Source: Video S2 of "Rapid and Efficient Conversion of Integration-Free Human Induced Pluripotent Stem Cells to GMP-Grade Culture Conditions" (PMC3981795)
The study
The authors make human induced pluripotent stem cells (iPSCs) from skin fibroblasts by daily transfection with modified mRNAs, move the lines to xeno-free, clinical-grade (GMP-compatible) culture, and re-test their ability to differentiate.

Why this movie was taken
It is part of the differentiation tests on the GMP-transitioned lines. The line is RiPSC.HUF1, from dermal fibroblasts of a healthy 28-year-old man. Cells were dissociated, grown in suspension as embryoid bodies (EBs, the rounded cell aggregates in view), and put through a cardiomyocyte differentiation protocol: sequential BMP4, Activin-A and the small molecule IWR-1 in defined medium. Single panel, greyscale transmitted light; no fluorescent marker or colour reporter is mentioned. The red clock at top right runs from 00:00:00 to 00:00:23, read as hours:minutes:seconds, so about 23 s; many frames are duplicates. The day of differentiation, magnification and scale are not given.

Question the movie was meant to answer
After this protocol, what, if anything, do the aggregates do during the recording, which of them, and with what timing?

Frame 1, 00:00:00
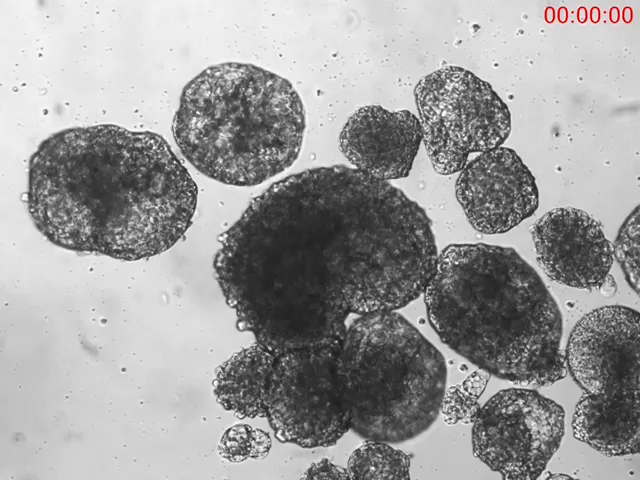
These embryoid bodies are free-floating communities of iPSC descendants that have been pushed toward heart muscle. In other work, BMP4 and Activin-A drive pluripotent cells into mesoderm, and IWR-1 then stabilises Axin and damps Wnt/β-catenin signalling, which favours cardiac fate. Any cardiomyocytes formed would be expected to depolarise spontaneously, release calcium from their internal stores, and shorten their sarcomeres. Gap junctions would pass the excitation between neighbours, so a connected patch would twitch as a unit, while separate aggregates would each keep their own rhythm. The recording therefore tests function: does any aggregate contract, how regularly, and is it paced together with the bodies it touches?

At the start, the cells are held in compact, mostly intact aggregates of very different sizes. Several adhere in a central cluster, where the largest body presses against or has partly fused with smaller lobes; whether they are electrically coupled is unknown. Their dark interiors reflect thick, dense tissue, possibly with some dead cells, and do not identify cardiac muscle. Some bodies have smooth, cohesive margins, while others are knobbly with loosely attached surface cells, and small blistered clumps nearby are probably deteriorating. With no cardiac reporter and only one instant, fate and contraction cannot yet be judged.

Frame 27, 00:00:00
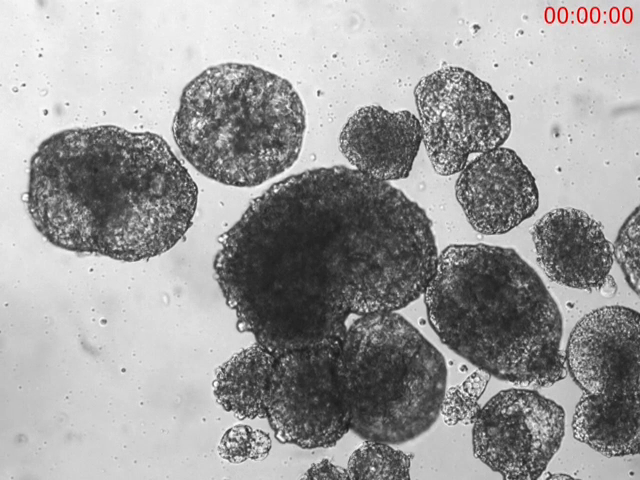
The largest free embryoid body makes the only active-looking movement here: late in this fraction of a second, the tissue in its outer third, on the side facing away from the central cluster, shifts abruptly and stays shifted for the last third of a second. The rest of that body, its rounded neighbour and the background keep their texture, so fluid drift or rocking of the whole aggregate is unlikely. A small patch of cardiomyocytes shortening inside a mostly passive body would look like this, with too little force to pull the whole outline inward. One small shift without a seen recovery is not yet a beat.

The central cluster makes no contraction; its outlines, dark zones and contacts between lobes keep their shape. This stillness says little about fate. In other work, iPSC-derived cardiomyocytes often beat about once a second or slower, so even a beating cluster could be in its resting phase for this whole interval, with cytosolic calcium low and sarcomeres relaxed. Only repeated shortening and recovery would separate rest from absence of muscle.

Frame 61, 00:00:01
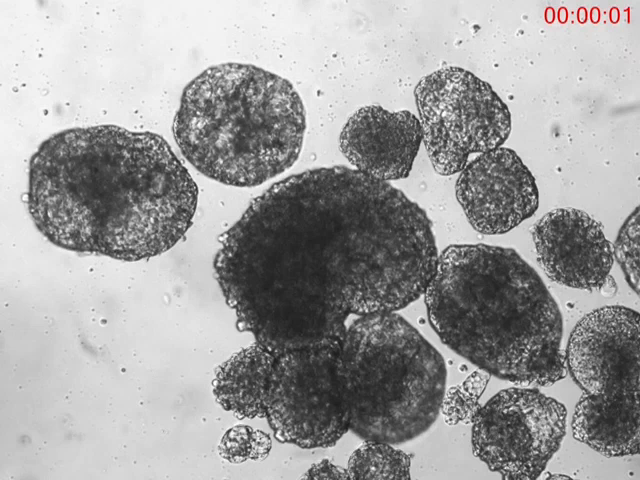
The central cluster contracts just before the clock reaches 1 s, so it does contain contractile tissue. Almost at once the largest body's paler side rearranges and its upper margin dips inward, then the left and middle lobes are drawn toward the right lobe, which loses its fine streaks. The small body beneath the right lobe is pulled toward it a moment later. Within roughly half a second the lobes slide back and the streaks return. A quick deformation with a slower return fits calcium-triggered sarcomere shortening in a coupled cardiomyocyte patch, then calcium reuptake and elastic recoil. One event does not show a rhythm.

Two separate bodies move afterwards, while the cluster rests. The rounded neighbour of the largest free body shows a weak, brief rearrangement of its texture throughout, without a clear change of outline. Near the end, the rounded body below the ovoid one spreads its margin slightly outward while its dark core and paler flank shift against each other. Movements confined to single bodies, at times when the cluster is still, argue against fluid drift and are what electrically uncoupled pacemakers would produce. Neither is yet proven to be a beat, and slight rolling remains possible.

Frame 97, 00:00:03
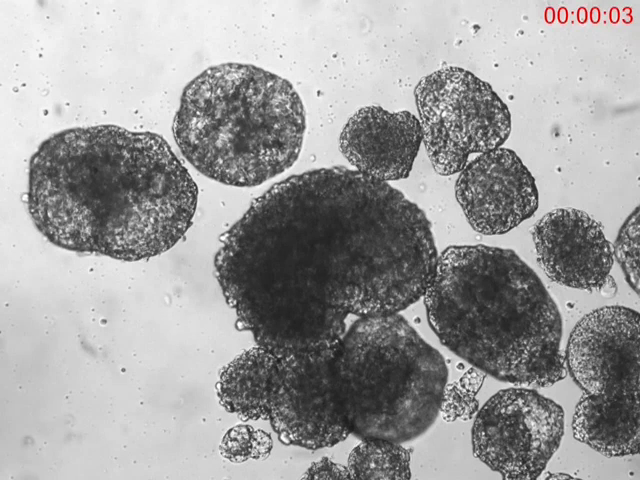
The central cluster contracts a second time, about two seconds after the first: after more than a second of near stillness, it moves abruptly as the clock approaches 3 s. The largest body's interior texture shifts first on its paler side, its upper margin then dips slightly inward, and slightly more than a tenth of a second later the attached lower lobes are displaced and their texture rearranged. The upper margin has largely returned by the end, but the lobes remain shifted. This order fits a coupled cardiomyocyte patch in or near the paler tissue shortening and dragging passive tissue with it. Whether the lobes are themselves excited or merely pulled is unresolved, and two events cannot show regularity.

The rounded body below the ovoid one draws its widened margin back in after about half a second, supplying the recovery missing before and strengthening the case for a contraction-relaxation cycle of its own. It does so before the cluster moves. A partly visible body at the edge of the view also shifts its inner texture just ahead of the cluster's beat, perhaps a weak twitch. Most other aggregates hold still, arguing against drift.

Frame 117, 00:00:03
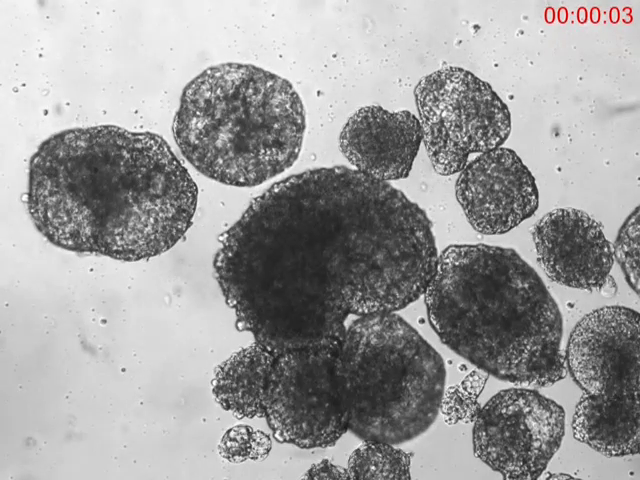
The central cluster now relaxes after its second contraction. Within the first few tenths of a second, the attached left lobe moves outward, away from the cluster, while the right lobe's free margin draws slightly inward. The groove between the left and middle lobes sharpens as their texture resettles. The cluster then holds this shape for the rest of the interval. A quick return followed by a pause fits calcium being cleared from the cytosol, cross-bridges releasing, and stretched tissue recoiling elastically. Without markers, a late contraction of a lobe itself remains possible.

The left and right lobes move in the same direction rather than each shortening toward its own centre, which favours their being carried by a contractile patch elsewhere in the cluster. The loose clump beside the right lobe also shifts and stretches, probably passively.

The largest free body repeats its weak local twitch in the same outer patch, nearly three seconds after the first, while the cluster is relaxing. Repetition at one site favours a small group of cardiomyocytes firing on its own rhythm. The other separate bodies barely change, so no shared pacing is evident.

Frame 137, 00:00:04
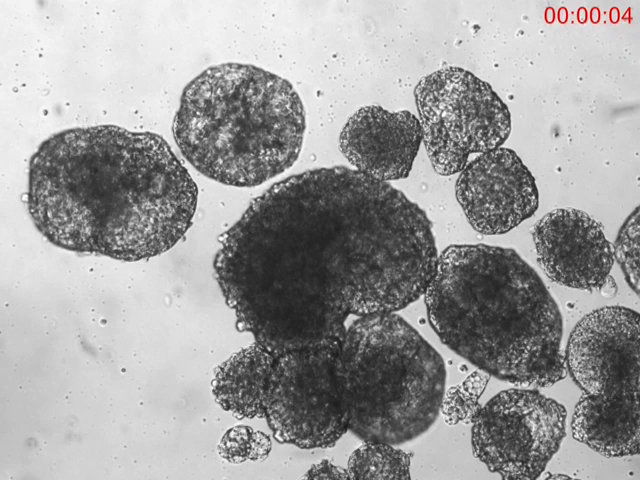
The rounded embryoid body below the ovoid one starts a second cycle, while the central cluster rests. It holds its shape for most of the interval. Near the end, its margin spreads slightly on both sides and its inner texture rearranges, with the dark core and paler flank shifting against each other. This repeats its excursion about two and a half seconds earlier, which recovered. Repetition of the same internal pattern makes chance rolling or a focus change unlikely and favours a patch of cardiomyocytes firing spontaneously and shortening, probably bulging the passive tissue sideways. Relaxation is not yet visible, and two onsets only suggest a slow rhythm.

The cluster's lobes and grooves keep their positions, as expected if its cells are between excitations; the brief loss of interior detail is compression. The rounded body therefore moves without the cluster, which supports separate pacemakers. The ovoid body between them stays still, so it shows no sign of carrying excitation across.

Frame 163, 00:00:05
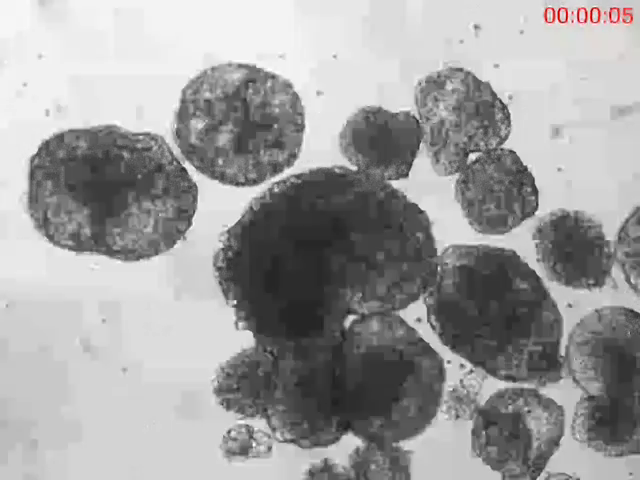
The central cluster contracts a third time. After resting for the first few tenths of a second, the paler side of the largest body abruptly rearranges, the left lobe is drawn in, and a dark seam appears where the middle and right lobes press together. The right lobe's texture shifts too, and its free margin then draws slightly inward. This beat starts just before 5 s, and the earlier ones started just before 1 s and 3 s, so the spacing is two seconds each time. That fits spontaneous pacemaking in a connected cardiomyocyte patch, with calcium release triggering sarcomere shortening. The seam and darker lobe core persist, so slow relaxation or tilting of a passively pulled lobe remains possible; compression hides the end of the recovery.

The rounded body below the ovoid one relaxes from its own excursion before the cluster moves, drawing its margin back in, and is then nudged slightly when the cluster beats. Its separate timing, and the stillness of most other bodies, favour separate pacemakers over shared excitation or fluid drift.

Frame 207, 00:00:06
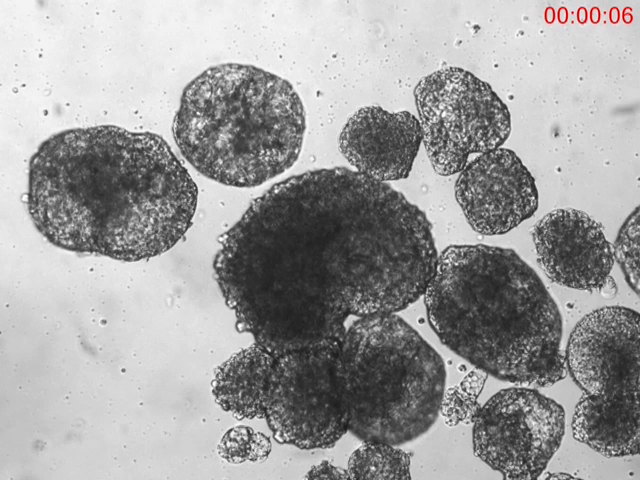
The central cluster mostly rests after its third contraction, then begins another at the very end. The largest body's outline, the lobes and the grooves hold nearly still for most of the interval, as expected once calcium has been cleared and cross-bridges have released. In the last few frames, the largest body's paler side and the adjoining face of the right lobe rearrange their texture slightly, while their margins barely move. This comes about two seconds after the last event, so the pacemaker is probably re-exciting the cardiomyocyte patch. With tissue detail restored, the right lobe's core looks paler and the seam softer, so compression probably exaggerated the persistent darkening I noted.

Other bodies twitch while the cluster rests. The rounded neighbour of the largest free body repeats its weak, whole-body rearrangement about four seconds after its first. The partly visible body at the edge shifts its texture again about three seconds after its first shift. The largest free body's outer patch then twitches a third time, again nearly three seconds after its last. Each returns in well under a second. Different intervals in separate bodies fit small cardiomyocyte groups paced independently.

The rounded body below the ovoid one shows no clear new excursion, so it appears to be between cycles.

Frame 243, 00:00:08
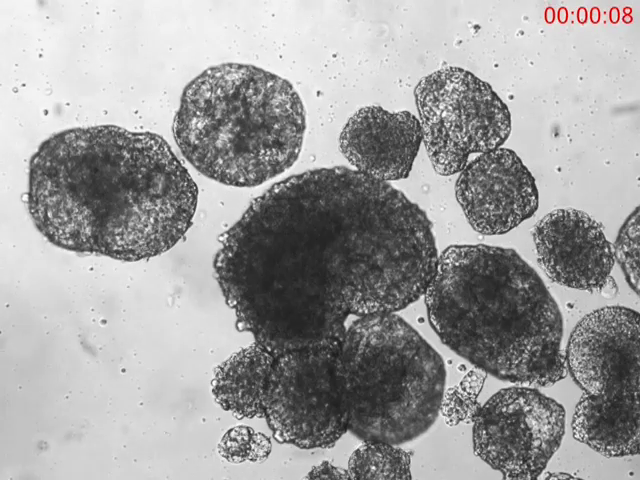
The central cluster completes its fourth contraction-relaxation cycle, so the small texture shift at the end of the last interval was its onset. Early in the interval the seam between the middle and right lobes darkens, the right lobe's fine streaked texture disappears, and the left lobe is drawn in as far as in earlier beats. The deformation persists for a few tenths of a second, then the streaks and lobe positions return and the cluster rests. Fast onset with slower recovery fits calcium-triggered shortening, followed by calcium reuptake and elastic recoil. The two-second spacing recurs, supporting a pacemaker-driven cardiomyocyte patch. Because the seam darkens again and eases with recovery, the earlier darkening was probably partly real compaction or tilting, although compression still blurs the interior mid-beat.

The rounded body below the ovoid one beats a third time, starting a tenth of a second or two after the cluster. Its margin spreads, its core and paler flank shift as before, and it recovers in about half a second. Its previous beats came while the cluster was at rest, and this one follows the last by about 2.7 s, so the overlap is probably two independent rhythms meeting by chance rather than coupling. Most other aggregates stay still.

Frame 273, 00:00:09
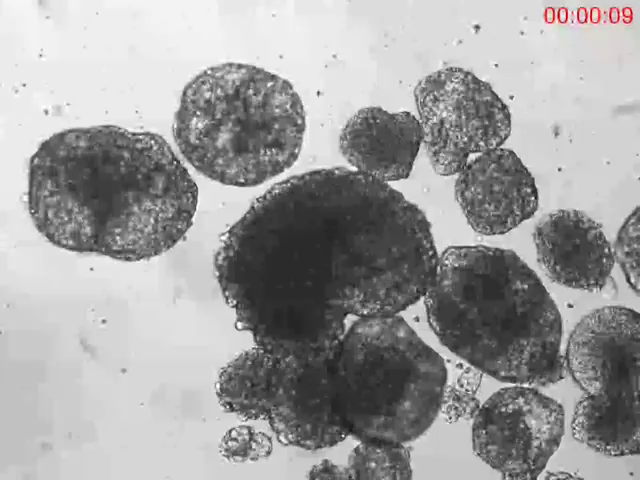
The central cluster begins a fifth contraction after resting for most of this interval. The paler side of the largest body moves first: its grain shifts and a faint curved fold appears just inside its free margin, while the lobes are still nearly in place. By the end, the left lobe has been drawn in toward the cluster and the right lobe has lost its streaks again. The same site has now led more than once, so the driving cardiomyocyte patch probably lies in or near that paler tissue, with the lobes mainly pulled along. Compression is heavy at the last moment, so the lobe's displacement is firmer evidence than the darkened interiors.

This onset again comes about two seconds after the last, making a regular, slow pacemaker more convincing. Relaxation is not yet visible.

The partly visible body at the edge twitches a third time just before the cluster does, again almost three seconds after its last. Its interval differs from the cluster's, so the near coincidence does not imply coupling. The rounded body below the ovoid one shows no clear excursion, and most others hold still, so the cluster's beat is not visibly spreading to them.

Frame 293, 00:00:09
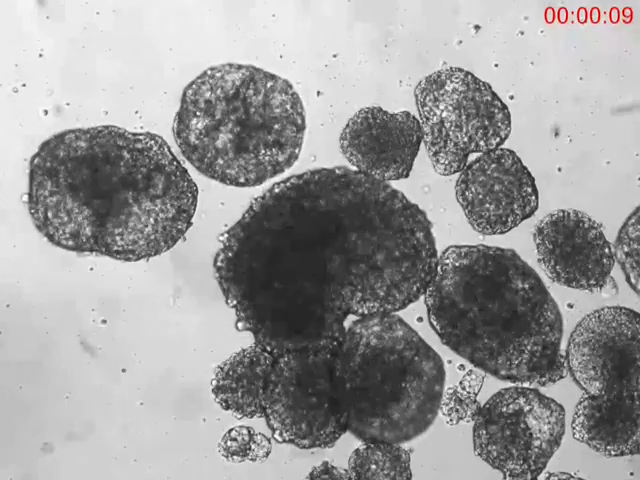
The central cluster now relaxes from its fifth contraction, supplying the recovery missing from the last note. Over the first few tenths of a second the left lobe slides back outward, the groove separating it from the middle lobe sharpens, and the right lobe's fine streaks return while its free margin draws slightly inward. The cluster then holds still; the brief loss of interior detail near the end is compression. This gradual return after a faster onset fits calcium being pumped back into stores, cross-bridges detaching, and elastic recoil of the stretched lobes. The outer lobes again shift in the same direction, as in the recovery near 3 s, and the loose clump beside the right lobe shifts and lengthens. Such repeatable motion supports passive carriage by one contractile patch, although weak contraction within a lobe is not excluded.

The largest free body's outer patch and its rounded neighbour both twitch now, about a tenth of a second apart. Earlier twitches of these two bodies were well separated, and their intervals remain different, nearly three and about four seconds, so this looks like two rhythms coinciding. The rounded body below the ovoid one widens at most marginally, too little to call a beat, and the remaining aggregates stay still.

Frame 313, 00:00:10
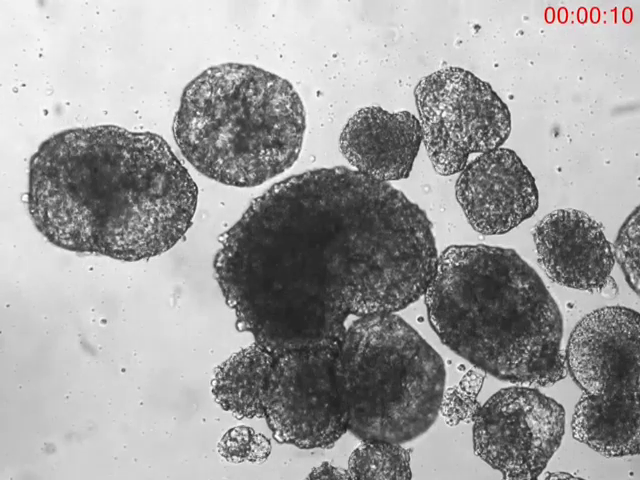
The central cluster is resting between beats. After relaxing from its fifth contraction, it keeps its lobes, grooves and outer margins in place through this whole interval, and the right lobe keeps its fine streaks. That is what a slowly paced cardiomyocyte patch should do in diastole: cytosolic calcium is presumably low and the sarcomeres relaxed, while pacemaking cells drift back toward threshold. With onsets two seconds apart so far, the sixth would be expected just before 11 s, so this pause fits the rhythm without testing it.

The large free body beside the cluster is also still. Its interior only loses and regains grain through compression, and no twitch is due there yet. The rounded body below the ovoid one makes no clear excursion either. More than three seconds have now passed since its third beat, longer than either of its earlier intervals, so its pacemaker is less regular than the cluster's or has skipped a beat.

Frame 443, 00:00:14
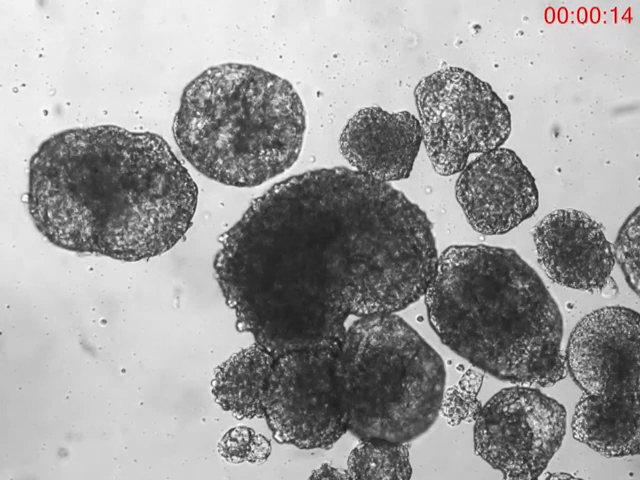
The central cluster completes two more contraction-relaxation cycles, one starting just before 11 s and one just before 13 s, then rests for more than a second. Each time the largest body's paler side rearranges its grain, the left lobe is drawn in toward the cluster within about a quarter second, and the right lobe loses its streaks. The lobe then slides back outward and the streaks reappear over roughly half a second, a slower phase consistent with calcium reuptake, cross-bridge release and elastic recoil. Both onsets keep the two-second rhythm. At each peak the small body beneath the right lobe is pulled toward it, and their contact darkens and afterwards only partly clears, so the two now rest closer together.

The rounded body below the ovoid one beats twice, about half a second after each cluster beat has begun or a little later, with its full margin spread and shift of core against flank. The first follows its previous beat by more than four seconds, the second by 2.2 s, so its rhythm is irregular and its delay behind the cluster is not fixed. The largest free body's outer patch twitches once, nearly three seconds after its last, its rounded neighbour once, about four seconds after its last, and the edge body once more. Separate bodies thus keep separate times.

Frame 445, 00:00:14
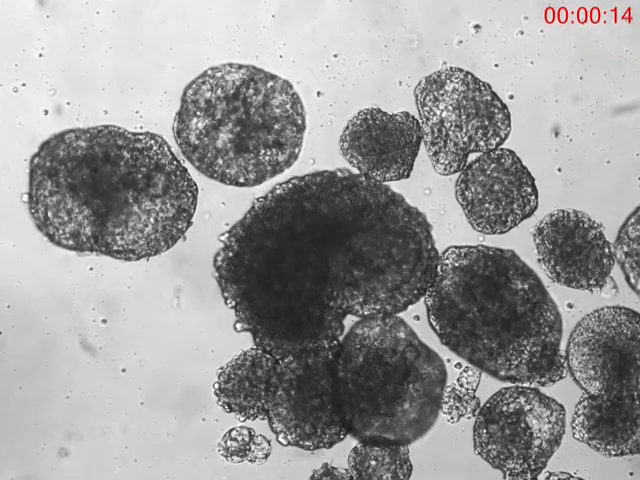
The central cluster contracts again, about two seconds after the beat just before 13 s, so the slow pacemaker rhythm continues. The paler side of the largest body shows the clearest sign of shortening: its upper free margin flattens inward, its grain rearranges, and the curved fold just inside the margin returns. This strengthens the case that the driving cardiomyocytes lie in or near that tissue, probably firing together through gap junctions as calcium release engages their sarcomeres.

The left and middle lobes are pulled in the same direction, toward the right lobe, which loses its streaks while its free margin edges outward. The loose clump beside it is pushed into a more compact shape, and the contact with the small body beneath darkens again. These shifts fit passive loading, although contraction within a lobe remains possible. Relaxation is not yet visible.

The rounded body below the ovoid one and most separate aggregates stay still, so the beat remains confined to the cluster.

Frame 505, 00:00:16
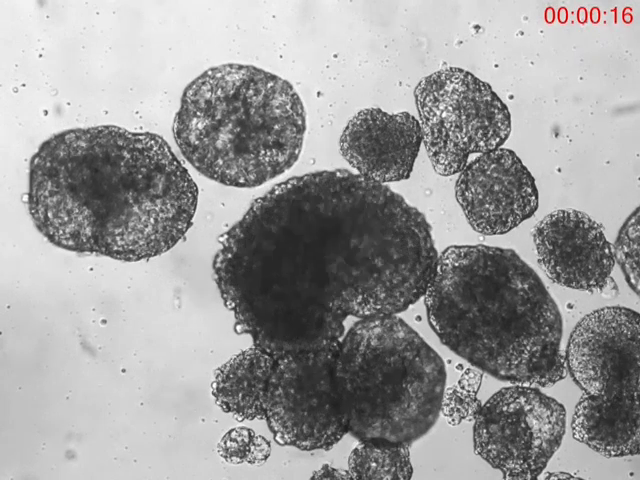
The central cluster relaxes from the contraction late in second 14, rests for about a second, then begins another beat. At first the right lobe stays dark and without streaks. Over the next several tenths of a second its streaks return, the left lobe slides back outward and the loose clump lengthens again. This recovery fits calcium being cleared from the cytosol and cross-bridges releasing, with elastic recoil returning the passive tissue to its resting shape.

At the very end, the largest body's paler side rearranges its grain and a faint curved fold reappears inside its margin, while the lobes have only begun to shift and the right lobe keeps its streaks. Compression smooths the interior, so this onset is tentative. Still, its timing, two seconds after the last, and its location repeat the earlier sequence, supporting a pacemaker-driven patch there.

The rounded body below the ovoid one makes a full beat while the cluster rests, about a second after the cluster's last onset and 2.3 s after its own. Its margin spreads, its core and paler flank shift against each other, and it recovers. The largest free body's outer patch and the edge body also twitch weakly, early on. A beat in one body while the cluster is in diastole again favours separate pacemakers.

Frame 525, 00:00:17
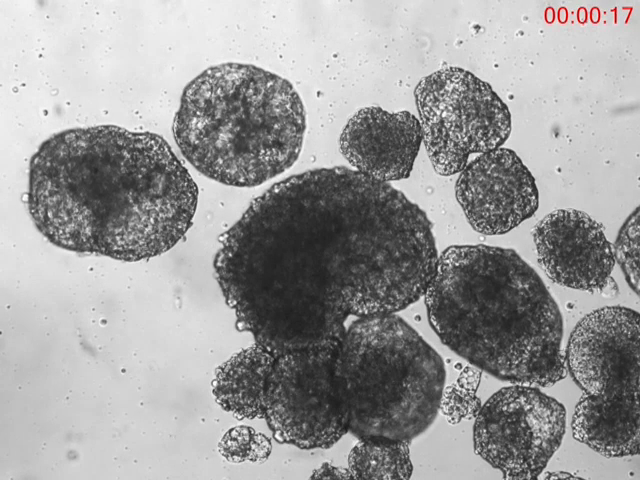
The central cluster carries the contraction that began late in second 16 through to relaxation, so its tentative onset was a real beat. The curved fold in the largest body's paler side disappears early as the tissue there rearranges. The left lobe is drawn in as far as in earlier beats, and the seam between the middle and right lobes darkens and broadens for a few tenths of a second, as expected if the lobes are pressed or tilted together by shortening elsewhere. By the end the seam narrows again, the groove beside the left lobe sharpens, and the largest body's upper margin rounds back outward.

Local tissue deforms before the lobes complete their inward swing, which again fits a driving cardiomyocyte patch in or near the paler side, with calcium reuptake and elastic recoil probably restoring the shape. Compression blurs the texture, so contraction within a lobe is not excluded.

The rounded body below the ovoid one is nudged slightly with the beat but shows none of its own rearrangement of core against flank. Most separate aggregates show no clear beat, so there is still no sign of shared excitation.

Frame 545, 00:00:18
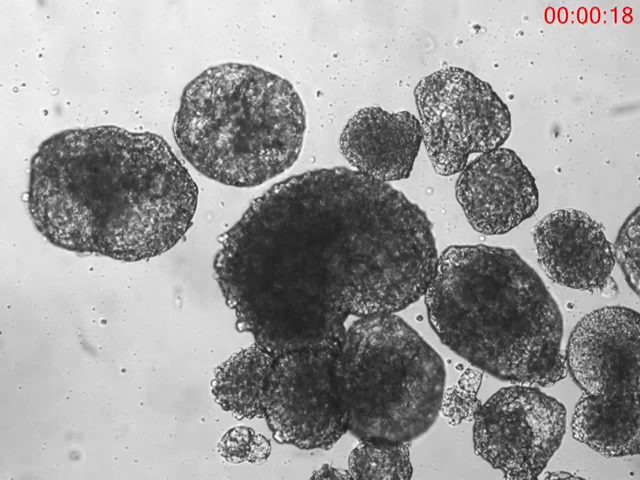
The central cluster is mostly resting after the beat that began late in second 16. Its lobes, grooves and outer margins hold their positions, and the right lobe keeps its streaks. The loose clump beside that lobe lengthens slightly, probably as the last passive recoil of relaxation. Cytosolic calcium has presumably fallen and the sarcomeres are relaxed, while pacemaking cells drift back toward threshold. With onsets two seconds apart, the next beat would be due late in second 18, so this pause fits the slow rhythm but does not yet test it.

A short, faint fold persists in the largest body's paler side while the lobes stay still. It follows a brief compression blur, so it could be residual blur or a very early contraction. Because it persists without clear shortening, the fold I used earlier as a sign of onset is not reliable evidence by itself.

At the very end, the largest free body's outer patch begins another weak twitch, nearly three seconds after its last, while the cluster is still at rest. This local rhythm is almost as steady as the cluster's but slower. The rounded body below the ovoid one and the other separate aggregates make no clear excursion.

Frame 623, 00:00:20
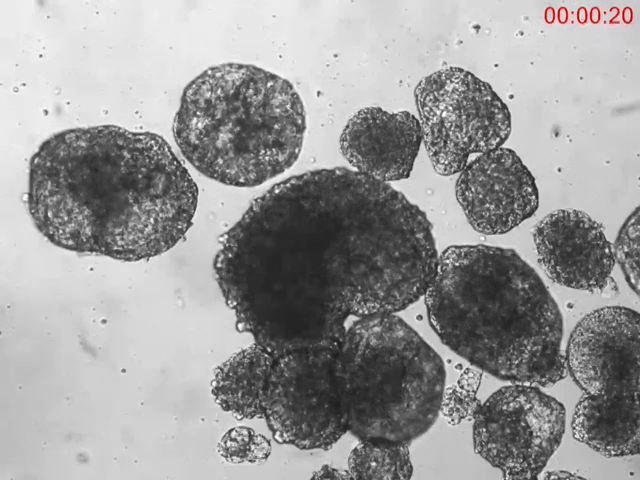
The central cluster contracts again late in second 18, then relaxes fully, continuing the two-second pacemaker rhythm. At the beat, the left lobe is drawn in and its groove with the middle lobe is nearly lost. The right lobe loses its streaks, its free margin edges outward and the loose clump beside it is compacted. This repeats the earlier pattern, with passive lobes probably carried by a synchronously excited cardiomyocyte patch elsewhere in the cluster. Within about half a second the left lobe has moved back out and the groove has reopened, while the streaks return more gradually. That fits calcium reuptake and cross-bridge release, with elastic recoil restoring the lobes. The cluster then rests; the smoother grain at the end is compression, since lobes and margins hold still. It had stayed at rest for several tenths of a second after the faint fold I noted last time, so that fold was probably residual blur rather than onset.

The rounded body below the ovoid one beats shortly before the cluster does, about 2.5 s after its last beat, so this time it leads rather than follows. The largest free body's outer patch finishes its twitch early in the interval. Its rounded neighbour rearranges weakly almost together with the cluster, although its earlier twitches fell at other phases, so this looks like coincidence rather than spread.

